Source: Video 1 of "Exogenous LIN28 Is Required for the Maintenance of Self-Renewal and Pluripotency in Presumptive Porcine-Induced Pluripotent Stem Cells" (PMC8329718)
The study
The authors reprogram pig fetal fibroblasts with retroviruses carrying four human factors (OCT4, SOX2, KLF4, C-MYC; 4TF), with or without LIN28 (5TF), and compare the resulting lines, including their ability to differentiate.

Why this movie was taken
It is part of the test of differentiation in culture. It shows line VSMUi001-A, made with 4TF (no added LIN28). Cells were formed into embryoid bodies (5,000 cells each) in medium without LIF and bFGF; for adherent cultures, day-3 bodies were plated on gelatin-coated coverslips, one per well, and checked daily for morphology and for heart-muscle-type activity. This is a single transmitted-light view at 40× magnification, with no fluorescent marker described; the black border is not part of the specimen. The culture day, frame interval and duration are not given, and there is no scale bar or clock.

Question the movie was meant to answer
Does any part of this culture move, and if so where, how often and how regularly?

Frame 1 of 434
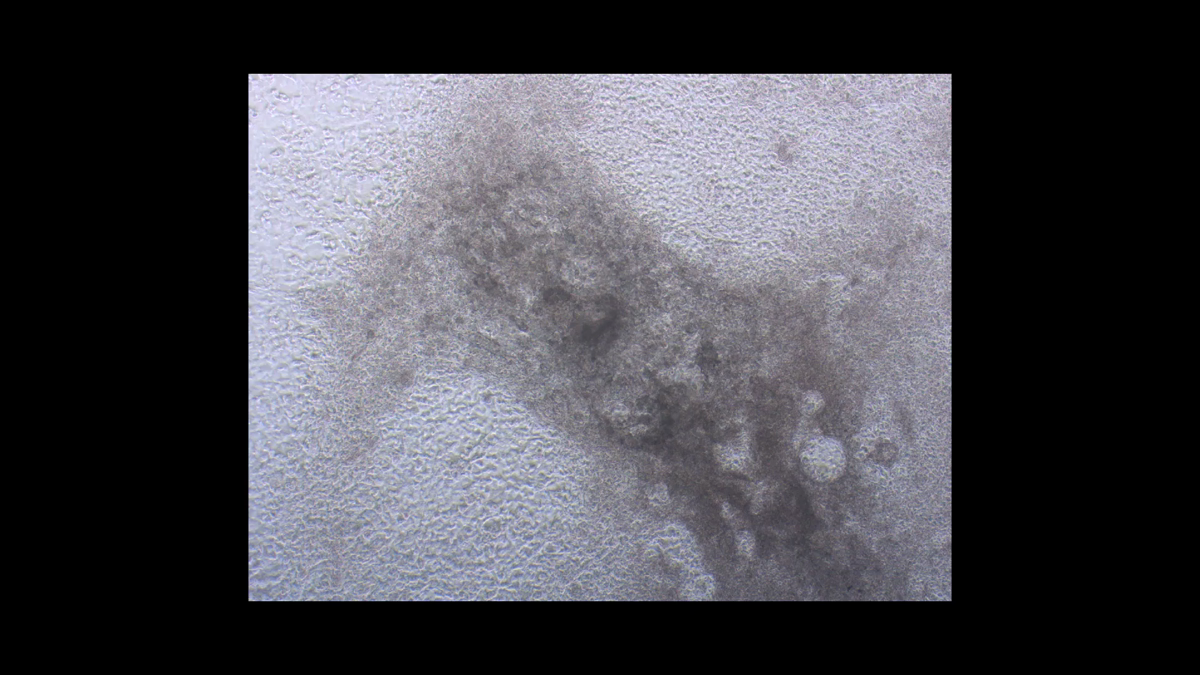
An embryoid body from reprogrammed pig fibroblasts has attached and spread, leaving a thick, multilayered ridge of tissue surrounded by a thinner cell sheet. The ridge absorbs and scatters more light because cells are stacked there, while the cobbled sheet beside it is close to a single layer. Rounded clear spaces at one end of the ridge are probably fluid-filled cysts or gaps lined by cells, common in embryoid bodies as epithelia form and pump fluid inward, though no marker identifies them here.

Without LIF and bFGF, the signals that hold pluripotency weaken, and contact among aggregated cells lets them drift into the three germ layers. In other pluripotent lines, some mesoderm becomes cardiomyocytes, which fire spontaneously: membrane depolarisation admits calcium, the sarcoplasmic reticulum releases more, and sarcomeres shorten. Gap junctions then spread each action potential, so a patch twitches together and drags its passive neighbours.

The movie tests whether line VSMUi001-A, made without added LIN28, has produced such a patch. A single frame shows architecture but neither contraction nor cell identity; the dense ridge is simply a plausible site. Repeated, local displacement that returns to the same position would suggest beating, whereas whole-field shifts would point to stage or medium movement.

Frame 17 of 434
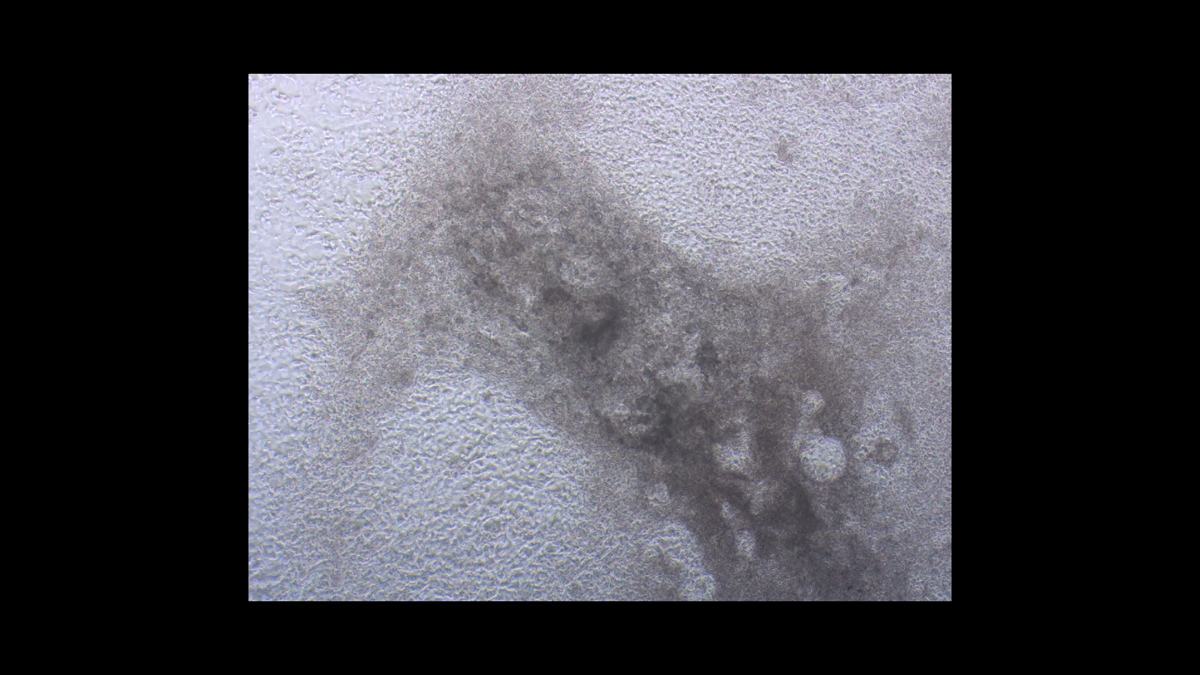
A small part of the tissue begins to pull at the end of this interval, in the pale folds of the ridge that lie nearest the cysts. The tissue is at rest to frame 12; from frame 13 the folds and the ridge margin beside them edge away from the cysts, by about 0.1% of the field width. The rest of the ridge, including the dense knots and the ring-like pale feature, keeps its outline, and the clear spaces and surrounding sheet hold still, which argues against stage or medium movement.

A small local pull could be the first stage of a contraction. In cardiomyocytes of other stem-cell cultures, a few cells reach threshold first and neighbours follow as the impulse crosses gap junctions; a local pull can also spread mechanically through tissue that does not contract. One faint shift cannot tell muscle from a non-muscle tug by spreading cells. Return of the folds to their earlier place would show it was elastic, and movement of the rest of the ridge soon after would mark the folds as a possible starting point.

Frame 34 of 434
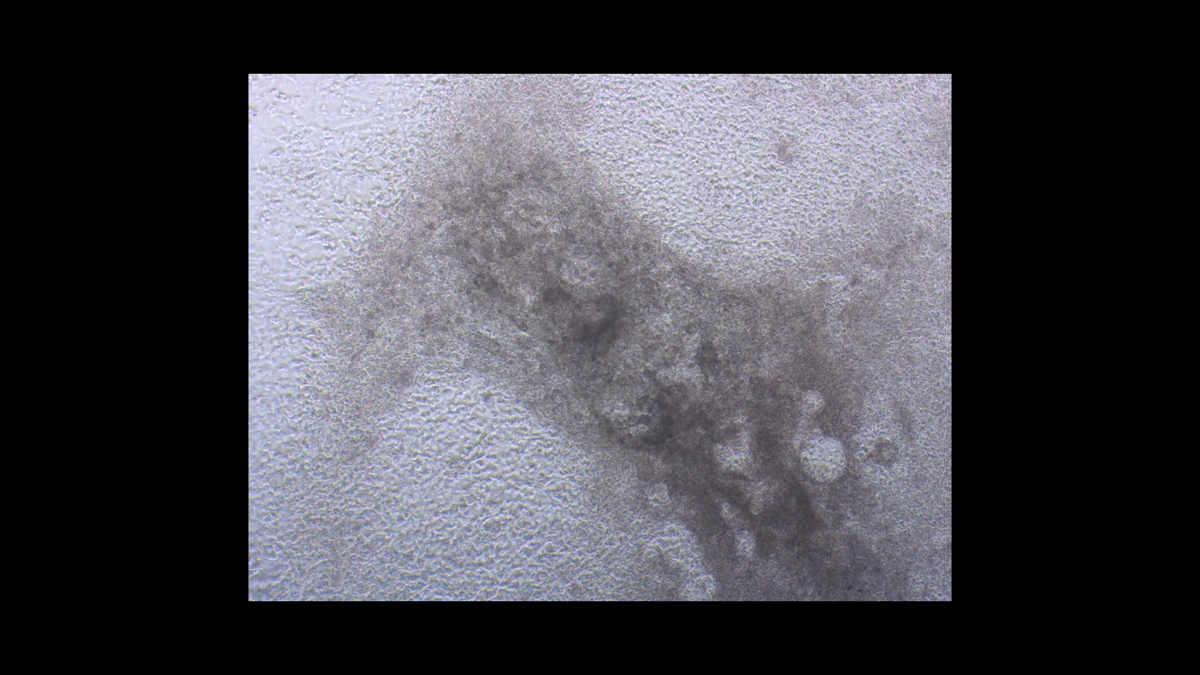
The thick ridge probably contracts once here and then relaxes. From frame 19 to frame 24 the pull that began in the folds near the cysts takes in most of the ridge: tissue from the cyst side and from the pale outer flank is drawn inward, toward the dark clumps beside the ring-like feature, by up to about 0.3% of the field width. By frame 25 the earlier pattern is back, and it holds through frame 34. The cysts and the surrounding sheet keep their positions, which argues against stage or medium movement.

Movement from several sides toward one region, followed by return, fits a group of cells shortening and then being drawn back by elastic neighbours and matrix as calcium falls. Cardiomyocytes are the leading candidate, but smooth or skeletal muscle-like cells are not excluded. The folds moved before the rest, so contraction may have started there, though one event cannot show whether an impulse or only tension travelled. One event also gives no rate or regularity; a repeat in the same place would be much stronger evidence.

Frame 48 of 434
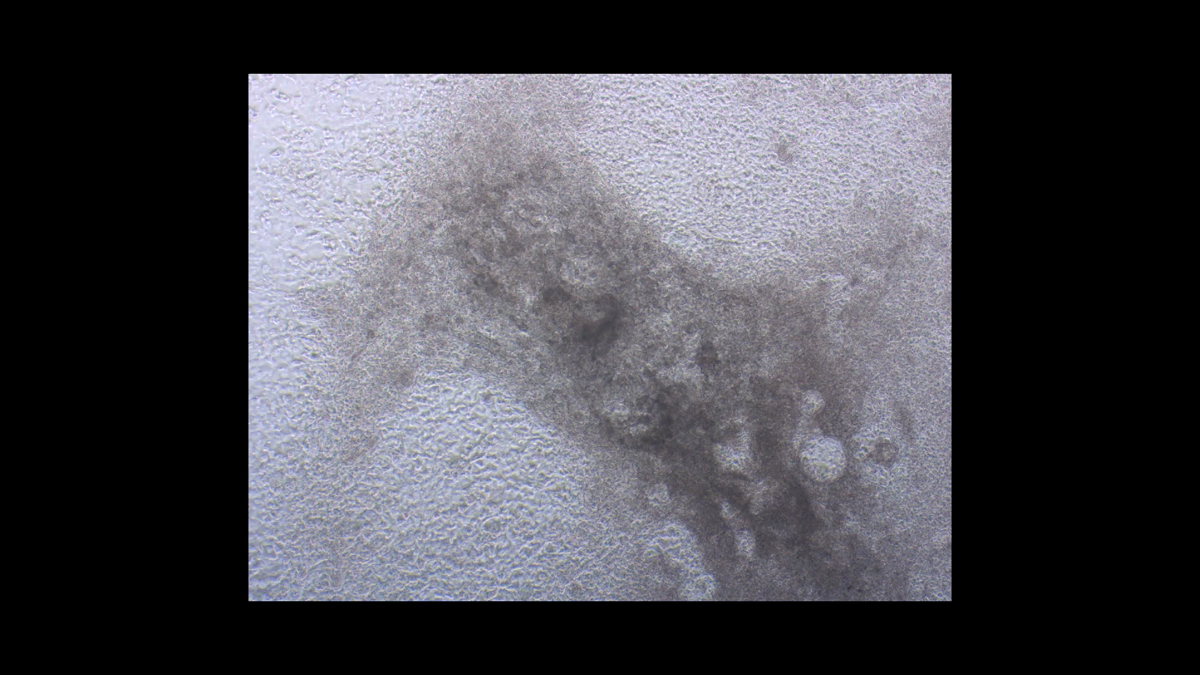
The tissue stays at rest through most of this interval. The ring-like pale feature and the dark knot below it keep their shape and spacing, and the cysts and surrounding sheet hold their positions as well. From about frame 43 the folds near the cysts edge very slightly away from them again, at the same site where the first contraction began.

The main mass of the ridge has now been relaxed from about frame 25 to frame 48, several times longer than the contraction itself. The pause would fit a slow pacemaker: in immature cardiomyocytes from other stem-cell lines, membrane potential drifts slowly back to threshold between beats, helped by spontaneous calcium release and pacemaker currents. The faint new pull may mean that this rest is ending, but it is far smaller than the first and could stay local. The unchanged resting shape suggests that the earlier event was elastic, leaving no lasting rearrangement of the ridge. A second full contraction would give the first estimate of an interval, in frames only.

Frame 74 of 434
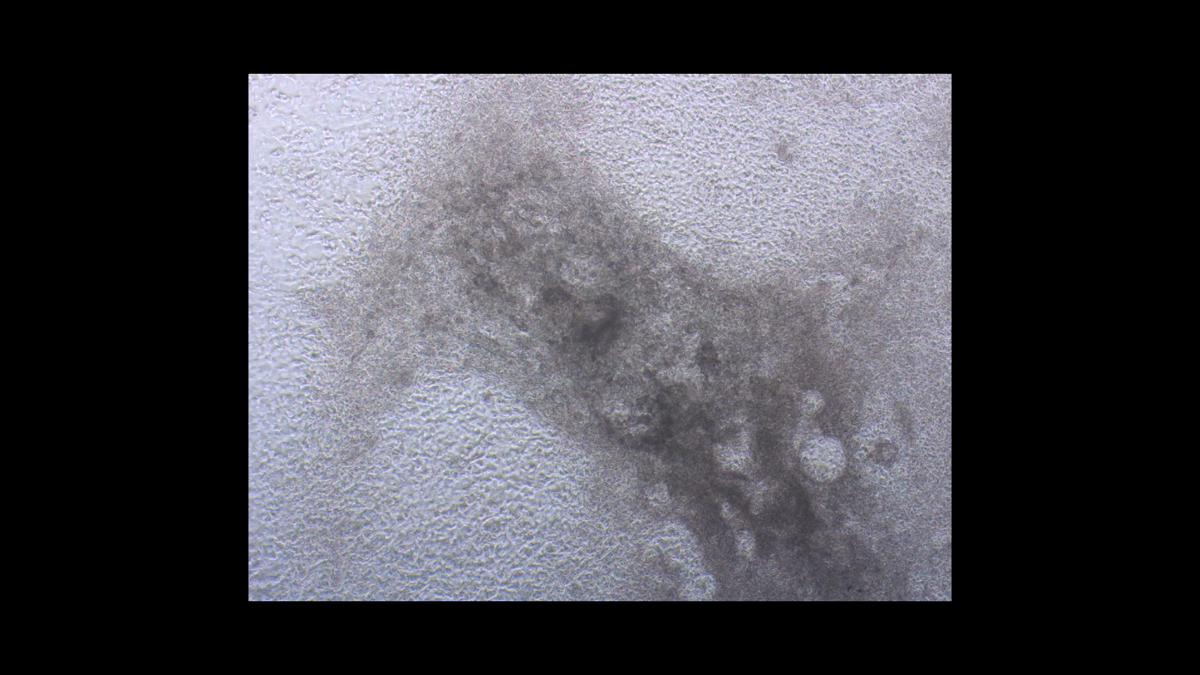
The same end of the ridge probably twitches a second time. Around frame 52 the mottled tissue beside and above the ring-like pale feature changes its pattern, with dark clumps on the flank edging slightly toward the ring. By frame 57 the resting pattern is back, and it holds through frame 74. The cysts and thin sheet stay in place, so the pull is again local.

A repeat at this site strengthens the case for a contractile patch with its own pacemaker, though the shift is small and caught in a single view. The two candidates lie about 30 frames apart, and one interval cannot show regularity. Brief shortening followed by a long rest fits immature cardiomyocytes: in other stem-cell lines, calcium is cleared and membrane potential then creeps back to threshold. The wider mottled area may be coupled cells firing together, or passive tissue dragged by a smaller group; this view cannot separate them.

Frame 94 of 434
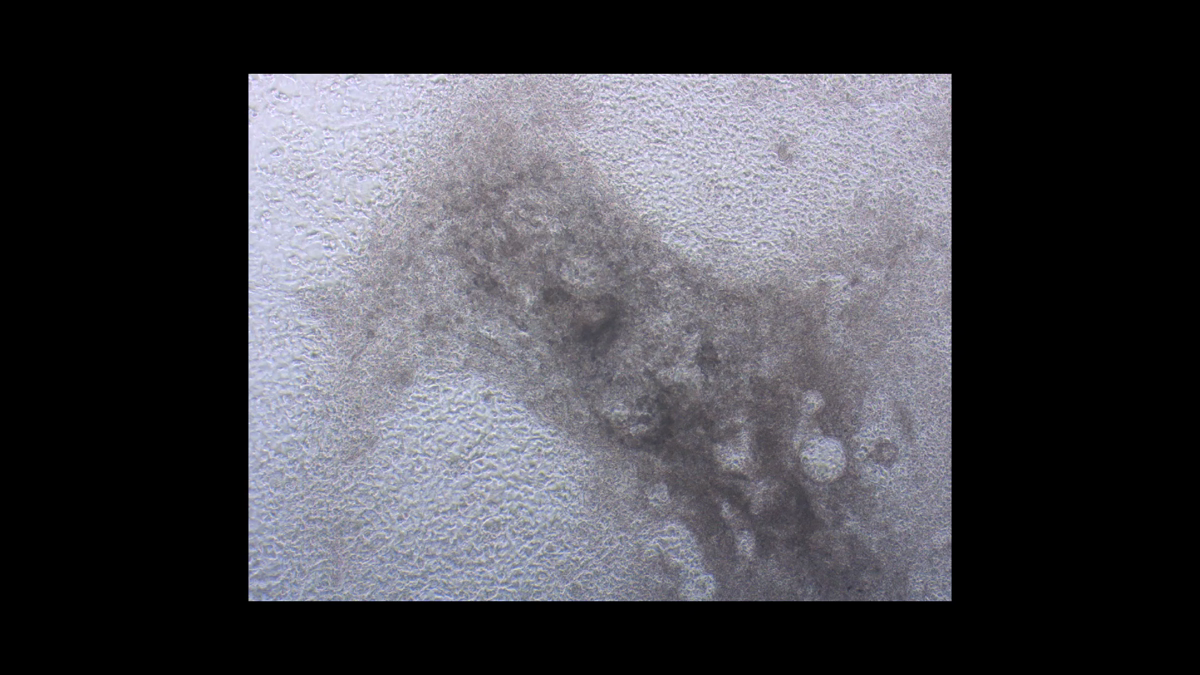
The contractile patch probably fires a third time, and it relaxes in order. From frame 79 to frame 84 the folds near the cysts and the dark clumps on the flank beside the ring-like pale feature are drawn into a different arrangement. From frame 85 the folds are back, but the tissue around and above the ring stays displaced, about half as far on the flank, until frame 90. From frame 91 the whole ridge is at rest, and it remains so at frame 94. The cysts and thin sheet stay still.

The cyst side therefore lets go before the end of the ridge farthest from it. It also moved first at the first contraction, so activity probably passes along the ridge, either as an impulse between coupled cells or as tension moving through passive tissue.

The three twitches lie 30 frames apart, the first hint of rhythm, though each image is repeated for six frames, so timings are no finer than that. Similar intervals favour a pacemaker that resets after each beat, as in immature cardiomyocytes of other stem-cell lines, although rhythmic smooth muscle remains possible. Video encoding can also refresh texture periodically, but that would not explain a local change that reverses. Without a frame interval, the rate cannot be given in beats per minute.

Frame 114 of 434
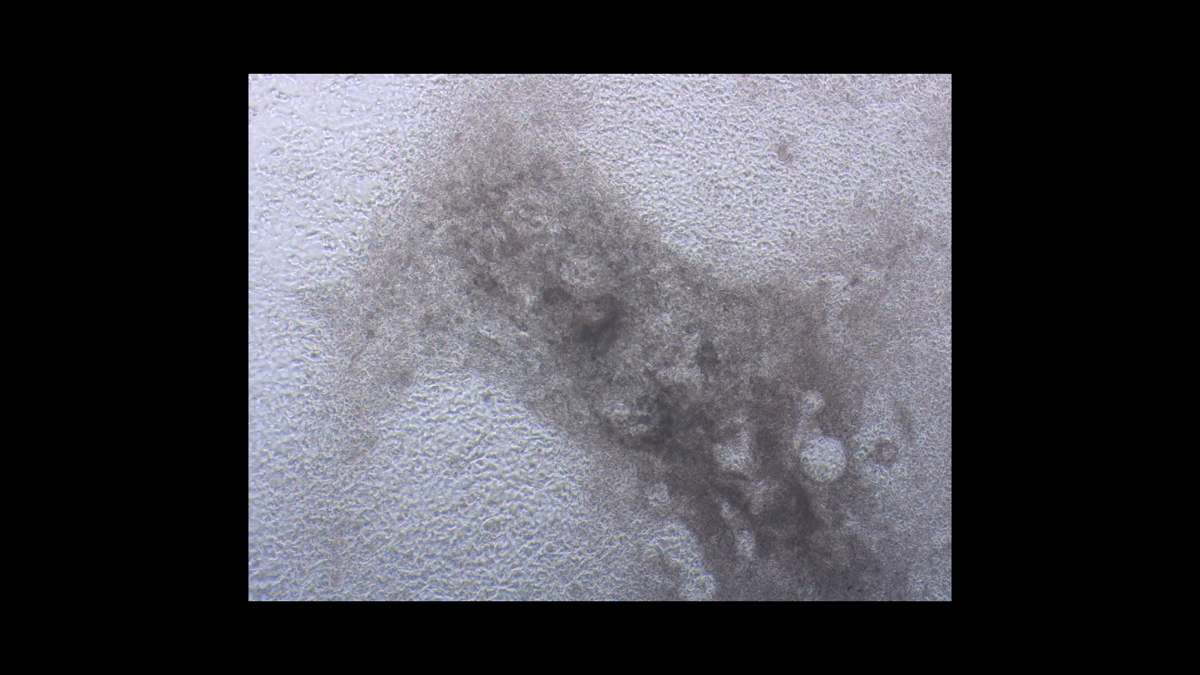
The contractile patch stays relaxed for nearly all of this interval, and its starting point may be stirring at the end. The ring-like pale feature, the dark knot below it and the clumps on its flank keep their shape and spacing through frame 114. From about frame 109 the folds near the cysts edge very slightly away from them, while the cysts and thin sheet stay still.

This tests the rhythm suggested earlier. Twitches near frames 21, 52 and 82 predict another near 112, and the ridge has not yet contracted as a whole. The faint pull in the folds resembles those that came just before the first two twitches, so a beat is probably beginning slightly late rather than missing. Uneven intervals would not exclude cardiomyocytes: in other stem-cell cultures, small immature patches often vary from beat to beat because few coupled cells set the pace. A twitch soon after frame 114 would keep the rhythm plausible; a long silence would weaken it.

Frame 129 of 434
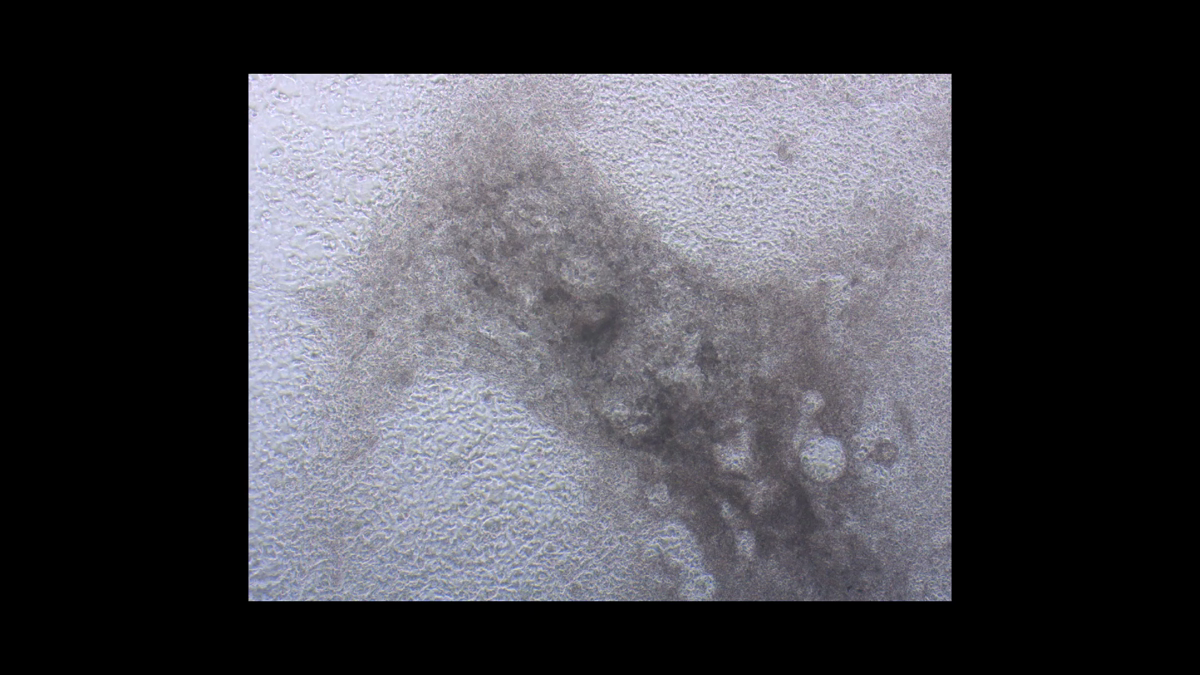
The contractile patch probably fires a fourth time, slightly later than predicted. At frames 117 and 119 the pale folds and mottled tissue above the ring-like feature lose their resting arrangement, and the small bright spot and dark clump beside the ring shift slightly. By frame 121 the resting pattern is back, and it holds through frame 129, while the cysts and thin sheet stay in place.

The candidates now lie near frames 21, 52, 82 and 117, spaced roughly 30 to 35 frames apart. The late beat therefore keeps the rhythm plausible, with modest variation, though sparse sampling blurs each timing by a few frames. Repeated return to the same resting shape suggests that one group of cells shortens and its elastic surroundings reset it. Slow, slightly uneven pacing would suit a small immature cardiomyocyte patch, in which calcium release and membrane drift set the next beat, but cell identity remains unproven without markers or electrical recordings.

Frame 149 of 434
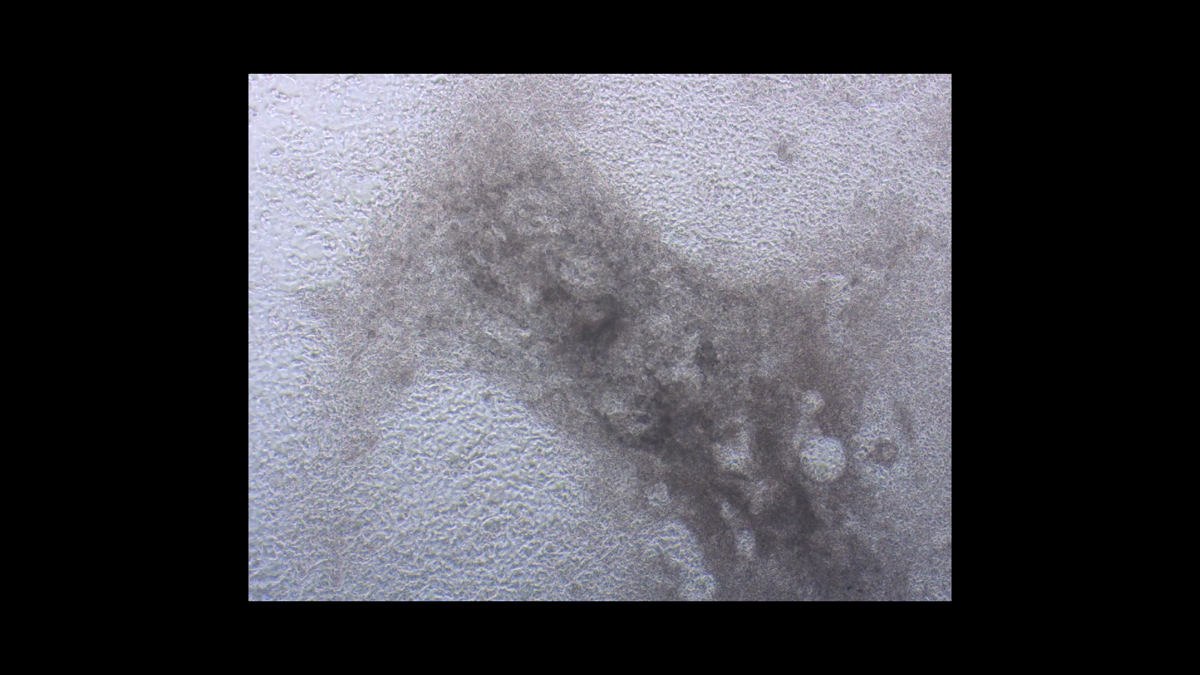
The contractile patch probably fires a fifth time and is still displaced at frame 149. It rests through frames 129 to 142, then at 146 and 149 the clumps and pale streaks on the flank beside the ring-like feature change arrangement. The pale folds farther along the ridge, toward the cysts, flatten and blur. The large cyst and thin sheet hold still, so this is not stage movement.

The onset lies between frames 142 and 146, roughly 30 frames after the fourth candidate, so the late beat looks like modest variation rather than a lost rhythm. A pacemaker that resets after each beat would explain this, and cardiomyocytes remain the leading, unproven candidate.

The change in the distant folds suggests that the pull spans more of the ridge than the ring region alone. Gap-junction-coupled cells might shorten together there, or a smaller group might drag passive tissue. Recovery has not yet been seen; a return to the resting shape would confirm another elastic twitch.

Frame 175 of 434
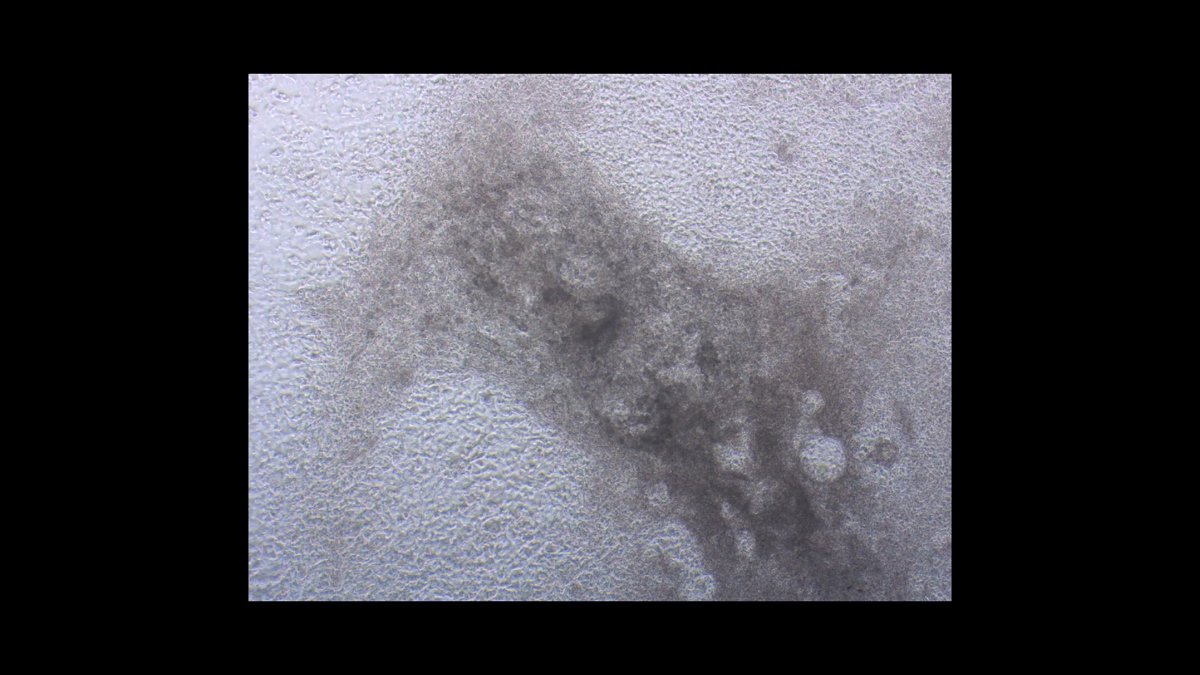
The contractile patch relaxes in stages and then rests, which completes the fifth probable twitch. By frame 151 the folds toward the cysts have regained their mottled, rounded pattern and most of the flank has returned, but the tissue above the ring-like feature stays partly displaced through frame 156. From frame 157 the whole ridge is at rest until about frame 174. The cysts and thin sheet stay still.

The third twitch ended in the same order, cyst side first and far end last, which favours one event travelling along the ridge over the whole patch acting at once. An impulse passing between coupled cells would do this, as would slower relaxation or drag in the far tissue; these images cannot separate them. In cardiomyocytes from other stem-cell lines, shortening ends as calcium is pumped away, and stretched matrix and neighbouring cells then help restore resting length; the same is probably happening here.

From frame 175 the folds begin to edge away from the cysts again, faintly. The earlier spacing puts the next full twitch at about frames 175 to 181, so this probably marks its start.

